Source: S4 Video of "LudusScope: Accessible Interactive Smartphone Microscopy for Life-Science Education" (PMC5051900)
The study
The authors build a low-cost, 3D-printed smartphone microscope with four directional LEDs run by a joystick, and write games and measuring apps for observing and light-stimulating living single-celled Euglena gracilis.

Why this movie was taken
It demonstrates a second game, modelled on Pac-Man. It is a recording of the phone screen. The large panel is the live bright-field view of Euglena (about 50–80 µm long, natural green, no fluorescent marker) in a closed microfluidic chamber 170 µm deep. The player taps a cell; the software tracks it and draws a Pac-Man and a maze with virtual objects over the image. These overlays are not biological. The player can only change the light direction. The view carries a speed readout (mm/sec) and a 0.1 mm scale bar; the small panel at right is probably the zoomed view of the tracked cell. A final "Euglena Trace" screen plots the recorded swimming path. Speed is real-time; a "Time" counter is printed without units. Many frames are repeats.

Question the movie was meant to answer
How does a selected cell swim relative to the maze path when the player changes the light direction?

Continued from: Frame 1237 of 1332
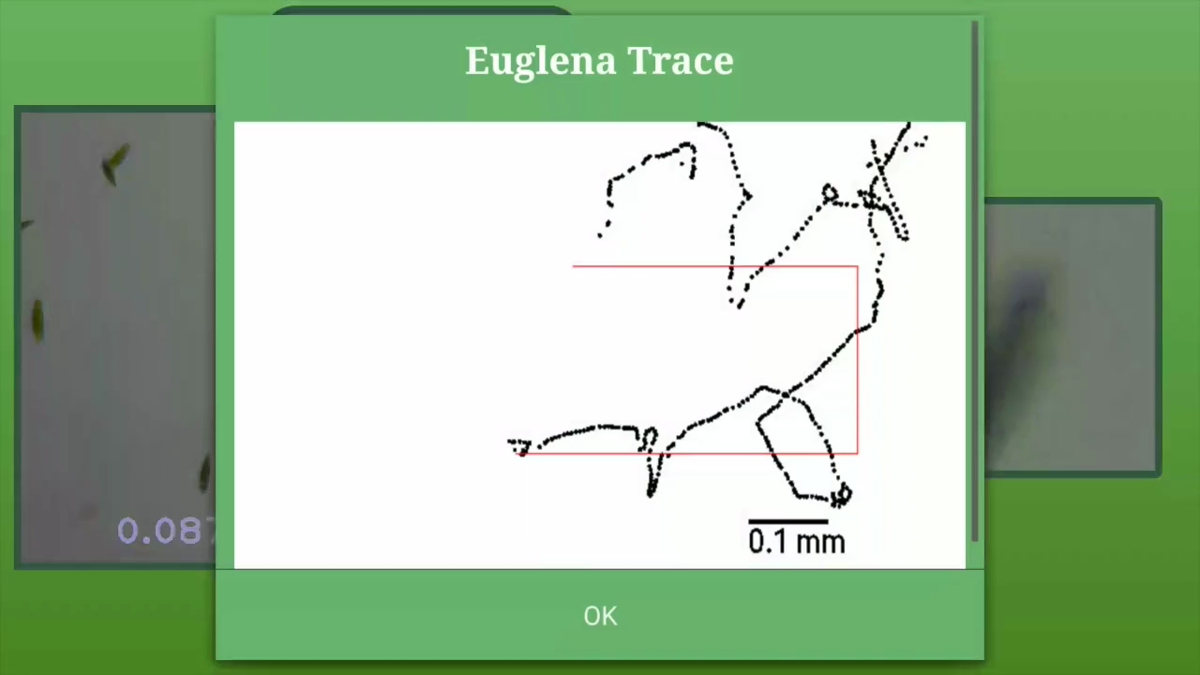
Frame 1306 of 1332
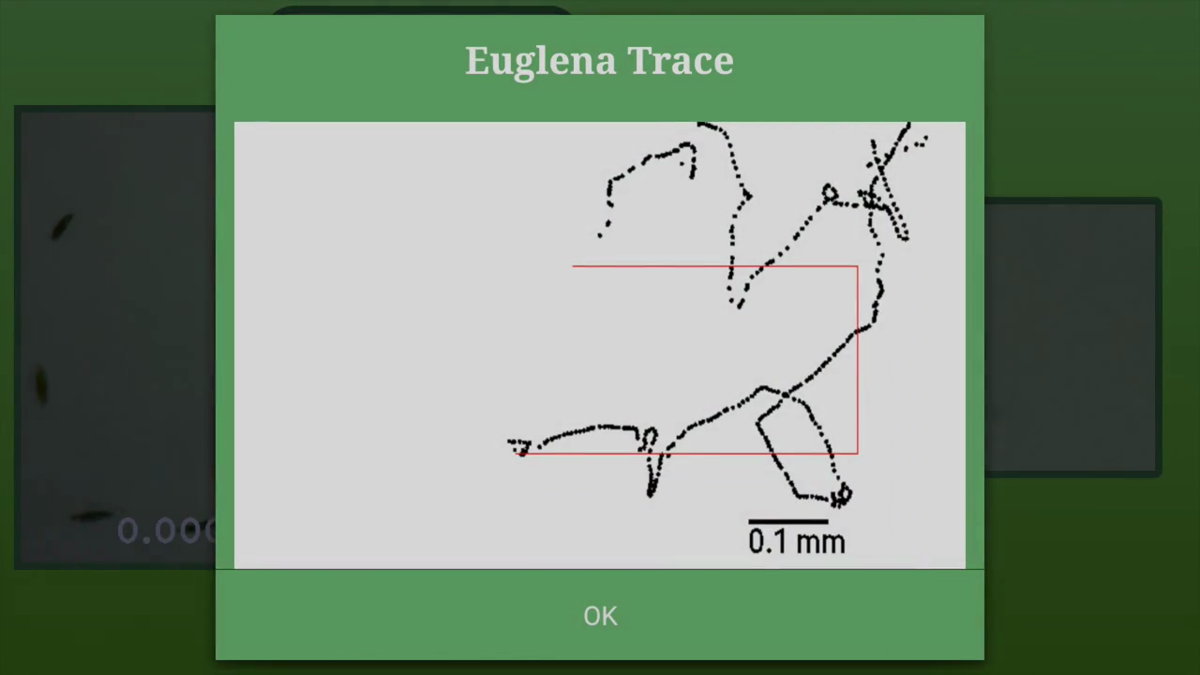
The cells keep swimming behind the unchanged trace. The tracked cell drops out of the zoomed view, so the readout's fall from 0.087 to 0.000 mm/sec shows that tracking was lost, not that a swimmer stopped. The darkening comes from the screen display and need not be a light stimulus.

In the visible strip at the left of the chamber, two overlapping cells separate quickly. One leaves over the upper edge while the other glides steadily toward the lower left, so they were probably crossing rather than dividing. A third cell comes out from under the panel and swims left, flattening from an oblique course to one almost directly away from the right side. If the right LED is still lit, this fits negative phototaxis, but the lamp is hidden. The left-edge cell moves down, crosswise to that lamp, its axis rocking from side to side as expected for helical swimming. Even now, the cells share no single heading.

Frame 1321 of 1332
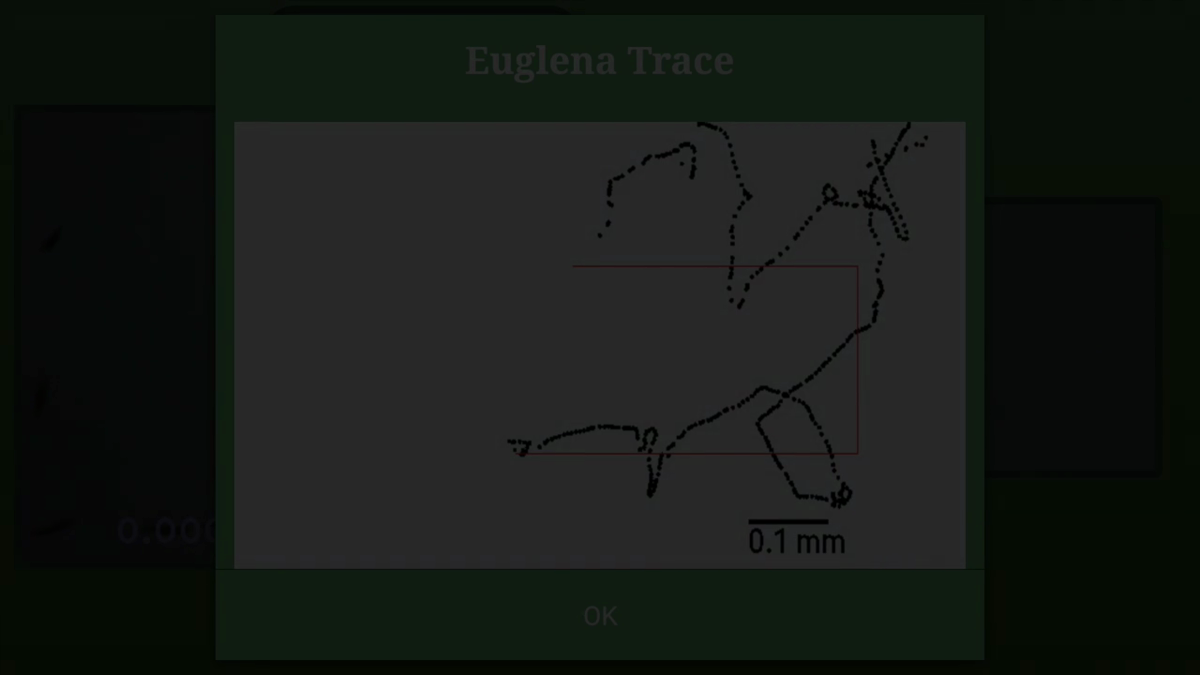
The visible cells go on swimming until the end, and none stops or makes a sharp turn. The cell that had flattened onto a course away from the right side travels about one more body length that way. Its axis then tilts back toward the lower edge, and its path bends slightly with it. This weakens the earlier reading of that flattening as negative phototaxis; it was probably one phase of helical swimming.

The left-edge cell drifts slowly down while its axis leans first one way, then the other, again as expected for a helical swimmer. The upper cell continues more slowly toward the lower left. A partly hidden cell beside the readout also seems to move left.

Everything on the screen darkens together, including the trace panel, so this is a video fade and not a light stimulus. The trace stays unchanged, so these last movements add nothing to the question of steering.

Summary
Each *Euglena* swims with an anterior flagellum while its body rolls about once per second (PMC11588070). From other work, the eyespot shades the photoreceptor once per roll, and the resulting signal, probably cAMP, switches the flagellum briefly to a turning beat. Steering can therefore come in steps, one per roll, while sudden light changes can trigger photophobic turns.

Times assume 30 frames per second, which fits the printed counter. The cells began without a shared heading (frame 1). The selected cell stalled, and the tracker passed to a neighbour (by about 1.5 s). That cell ran away from the left LED (about 3 s), turned abruptly after a flicker in brightness (by 4 s) and reversed again around the switch to the bottom LED (by 7 s). Its clearest steering was a pair of turns, about 0.9 s apart, away from the top LED (7–12 s), followed by a near-stall and two straight legs joined by a sharp corner (12–18 s). It left the view at about 23 s, and the marker passed to other cells, one of which stalled and reversed repeatedly (25–30 s). Later switches (30–41 s) turned some cells away while others held course. Two slow or stationary cells contrasted with the swimmers. The trace then appeared, and no population-wide heading ever formed.

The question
The movie answers this partly. The tracked swimming follows the maze only loosely, mixing straight runs with stalls, sharp turns and loops. The best light-linked response lies in frames 205–370, where the cell turns in two steps away from the newly lit top LED without stopping; frames 370–535 add a weaker case. Both fit negative phototaxis. Against precise control, the cell turned with no change in the LED icon (frames 82–115), did not turn clearly away from the right LED (535–700), and a later tracked cell leaned toward that lamp (910–979). The exact light is also uncertain: the icon fades between states, and the field brightens or dims suddenly at many times when the icon does not change. In the companion tracing movie, similar jumps accompany LED switches, so the player may have moved the light more often than shown. The trace (1237–1321) combines several cells, starting with a handover near its first points, so its U-shape is not one steered path. Without light-off or constant-light controls, spontaneous turning cannot be separated from phototaxis.

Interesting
1. Cells in the same field responded differently to the same lamp (frames 979–1156): some curved away, while others swam about 0.1 mm toward it. Photophobic motions are also mixed in other work, from rotation on the spot to undisturbed straight swimming (PMC5325543). The cells may differ in adaptation, metabolism, photoreceptor signalling or local light intensity. I am confident of the variation, not its cause. Repeated switches on individually tracked cells, with intensity mapped, would test this.

2. Near-stalls preceded several new headings, leaving compact knots in the trace, and other turns were corners completed within half a second. These may be photophobic turns, single turning beats within one roll, or helical pitching out of focus; confidence is moderate. High-speed imaging of the flagellum in depth, with randomly timed light steps and no-step controls, would separate them.

3. The inner-box cell stayed local but crept about 40 µm in 41 s, roughly 1 µm per second, while pivoting and changing outline. It can be followed almost throughout without a jump, so replacement by another cell is unlikely, and "anchored" is too strong. It may be loosely attached and creeping by body-shape changes, or drifting slowly along a surface; confidence in the creep is high, in its cause low. The lower-right cell stayed fixed more convincingly. Gentle flow and surface-focused imaging would test attachment.

